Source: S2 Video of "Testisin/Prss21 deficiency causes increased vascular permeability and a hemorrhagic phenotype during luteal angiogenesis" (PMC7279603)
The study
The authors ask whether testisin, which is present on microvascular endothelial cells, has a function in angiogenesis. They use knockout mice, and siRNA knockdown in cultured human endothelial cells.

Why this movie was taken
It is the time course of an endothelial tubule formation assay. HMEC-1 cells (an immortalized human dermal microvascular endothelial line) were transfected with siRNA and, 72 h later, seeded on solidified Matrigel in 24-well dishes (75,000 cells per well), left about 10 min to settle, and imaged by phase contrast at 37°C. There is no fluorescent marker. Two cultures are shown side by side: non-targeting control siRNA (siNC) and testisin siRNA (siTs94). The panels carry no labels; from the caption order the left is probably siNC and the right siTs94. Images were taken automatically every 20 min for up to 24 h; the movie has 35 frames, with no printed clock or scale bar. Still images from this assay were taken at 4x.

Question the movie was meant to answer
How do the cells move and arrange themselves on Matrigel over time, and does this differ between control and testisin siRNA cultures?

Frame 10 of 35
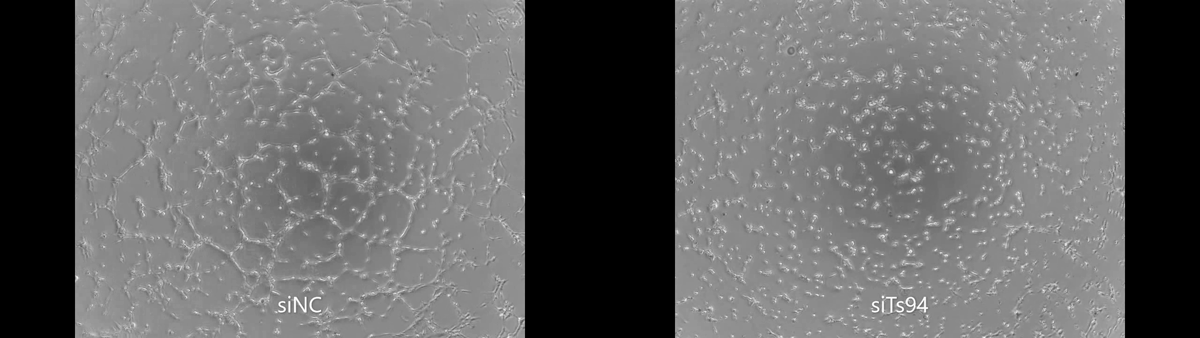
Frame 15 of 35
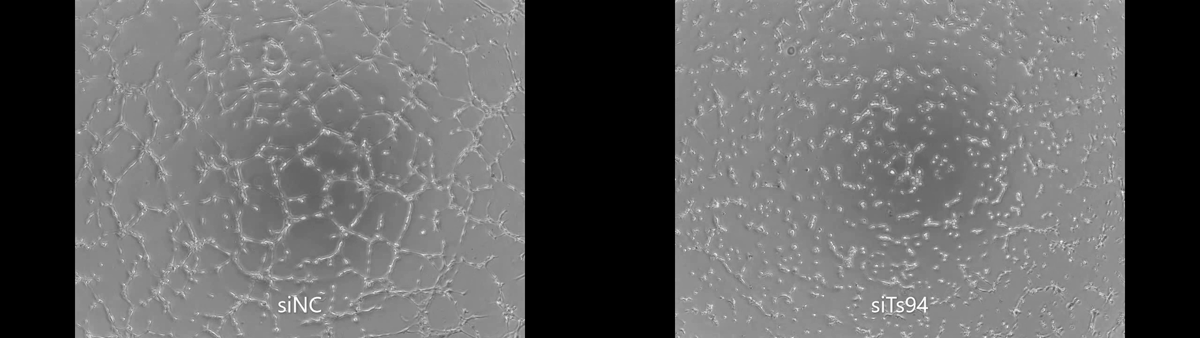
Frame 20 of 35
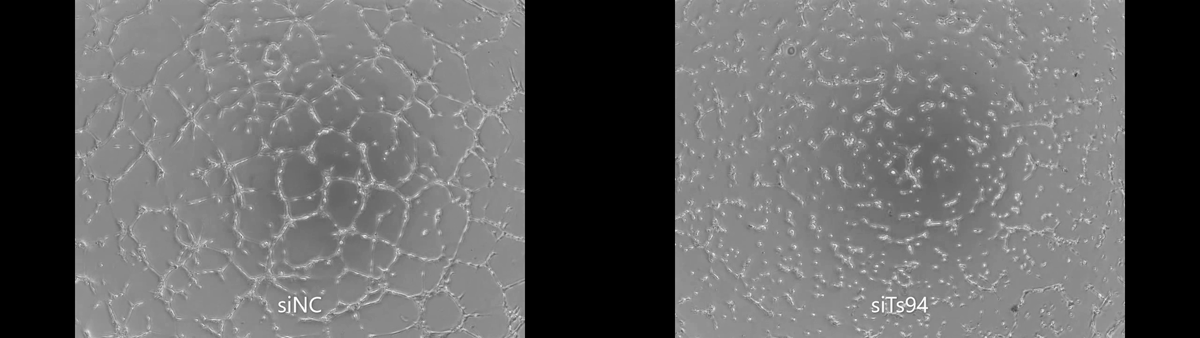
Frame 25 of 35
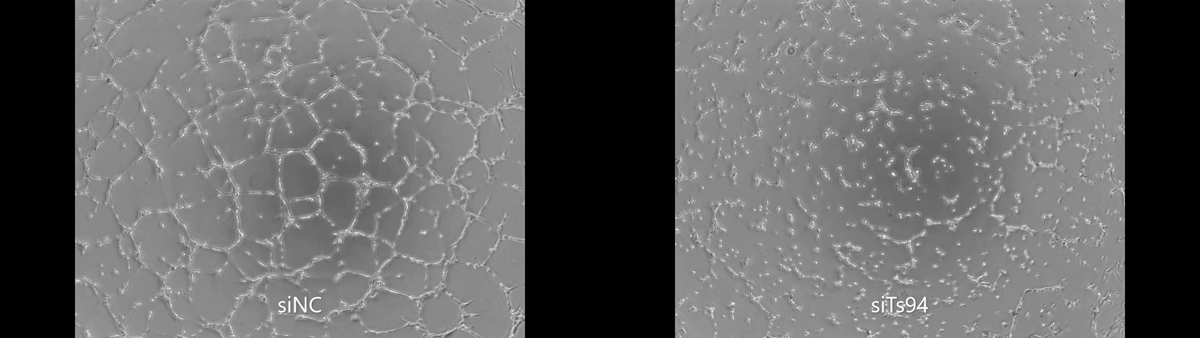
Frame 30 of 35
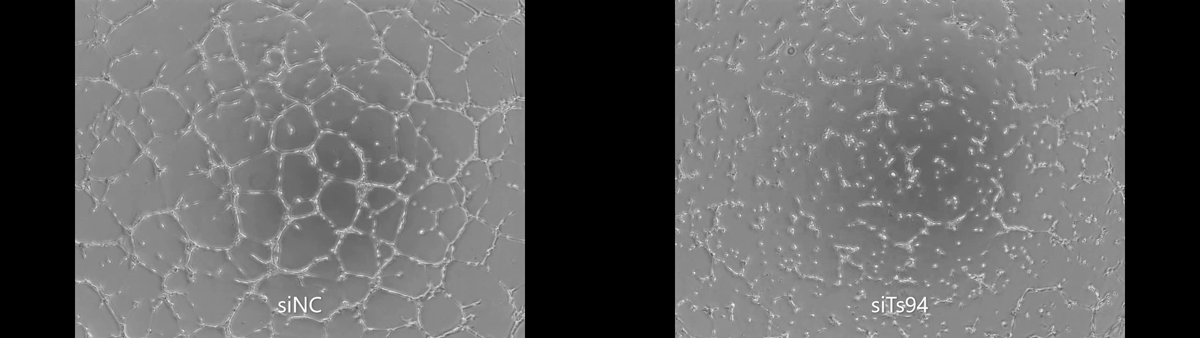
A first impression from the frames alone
A small ring-like group of knockdown cells closes into a column instead of opening into a mesh. Frames: around frames 7-13, siTs94 cells near the centre lie around a small rounded cell-free spot. From about frame 13 the group becomes a Y-shaped chain, and by frames 32-35 a narrow column. The notes say no lasting mesh is enclosed, but this may be a short-lived, incomplete loop. Inference: an isolated loop has no outer cords pulling on its nodes, so its own contraction could close it, whereas control meshes are held open by connected neighbours. Part of the failure could then come from missing network tension rather than inability to arrange cells around a space.

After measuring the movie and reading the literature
Knockdown cell "ring" does not close up
A group of testisin-depleted endothelial cells that seems to go from a ring to a column is really a loose circle of cells in which one side thickens into a chain, while the empty space beside it stays about the same size.

The tests that would settle the cause (a membrane label, cutting outer cords, tracking the gel) cannot be run on this movie. What follows concerns one group of cells in one knockdown well.

Endothelial cells on Matrigel normally pull together into cords that enclose empty meshes. The first reader saw, near the centre of the testisin knockdown, a small ring closing into a column, and proposed that a loop without outside cords collapses under its own contraction.

Enlarged, the sequence differs. Around frames 9-15 cells do lie around an empty spot. Its right side thickens into a chain, which becomes the column. Its left side, a small clump and a bright round cell, stays to the last frame. The gap between them goes from about 18-23 to 19 px, and the largest empty radius is 6-7 px early and 6.0-6.4 px at the end. The main spot therefore does not close (0 of 1); the column is one of its walls. Drift does not explain this.

Some measurements favour the first reader. The rim is almost complete at frames 13-15, so a brief joined ring cannot be ruled out; my contact test failed on a visible control ring and cannot decide. Such a complete rim is rare: 1 of 208 similar spots at that time, 2 of 232 just after seeding. A second arc just below does lose its space (5.1-6.1 to 2.2-3.0 px): around frame 20 its lower cells are left behind while its right wall becomes the column foot. I read this as an arc breaking, but contraction is possible.

The tension idea predicts that isolated pockets shrink more than networked ones. Counted strictly, 0 of 5 knockdown pockets and 3 of 16 control pockets ended below 0.7 of their size. Under five looser settings the counts were 5/30 v 5/35, 1/8 v 5/19, 1/8 v 4/22, 4/59 v 7/30 and 2/26 v 4/18. The prediction is not borne out, though pockets are only near-closed and there is one control well, shared by both movies. Nor does the second movie show a ring-to-column event in the area viewed.

The paper says knockdown cells move randomly and fail to coalesce, and plots almost no tube length; its siTs94 still contains the column, unremarked. Contractile networks, breaking clusters, isolated clusters at low density and closing lacunae are already published. The best account, at about 75%, is local clustering of a few neighbours into a chain. Whether weak adhesion, weak traction or poor motility underlies the failed network is untested.

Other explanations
A. Self-contraction of an isolated loop for want of outside tension (first reader). For: the lower arc closes down; the main rim is nearly complete at frames 13-15. Against: the main spot does not close. Pocket census, fraction ending below 0.7 of size, both knockdowns versus control: strict 0/5 v 3/16; other settings 5/30 v 5/35, 1/8 v 5/19, 1/8 v 4/22, 4/59 v 7/30, 2/26 v 4/18. Isolated knockdown pockets do not shrink more in 5 of 6 settings; in the most lenient they are level (17% v 14%). The strict census left out the lower arc, which lasted too few frames; looser ones include it. Pockets were not proven to be closed loops, so this is a weak test. A networked control ring near (273,55) also shrinks from about 6.3 to 5.0 px; by eye its rim opens late, but the open-arc measure does not show that (3-18 deg at frames 27-35, threshold 6). Likelihood 0.05 for the main spot, 0.15 for the lower arc.
B. Weak cell-cell cohesion, so arcs break before enclosing a space. For: the paper reports lower VE-cadherin; the lower arc loses its lower cells about frame 20. Against: the chain coheres for 20 frames; no junction marker. About 0.3, compatible with the best account.
C. Drift or focus artefact. Against: no drift. About 0.03.
D. Visual grouping of scattered cells. For: 2 of 232 near-rings exist at frame 1. Against: this spot is 1 of 208 at frame 13 at most, so it is not typical scatter. Contributes to the impression of a ring; the column is real.

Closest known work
Nearest: PMC6834294 (passages opened): Matrigel patterning by contractility; long narrow clusters break and retract and holes merge; isolated clusters form below a density threshold; puncture wounds expand, showing tension. Same: assay, tension idea, cluster breakage. Differs: no testisin, no single ring followed.
PMC4133044 (passages opened): a simulated endothelial network remodels by closure and bridging of lacunae. Differs: model, connected network.
PMC6327038 (passages opened): with contractility blocked, networks fail and cells mostly stay single. Differs: drugs, synthetic fibres.
PMC7411154 (passages opened): loss of a junctional actin regulator impairs Matrigel networks. Differs: gene, no ring fate.
Left as new: only the fate of one small cell group in one well, with no established cause.

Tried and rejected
Enclosed-space counts with a uniform-filter background missed most visible control meshes and were rejected. A percentile background finds them (2-px tolerance, threshold 6, frame 30: 21 in siNC, 3 in siTs94, 1 in siTs67). At frame 1 the same setting already gives 4, 3 and 6, and at 3-px tolerance scatter gives many more, so loose tolerances are not specific. Checks returned no output and were rerun. The frame-13 census (below 0.6 of size: 1 of 5 in siTs94, the lower arc, and 1 of 10 in siNC) stopped with an error at siTs67 and was replaced by checks. The rim-contact test failed its positive control and was not used to deny contact.

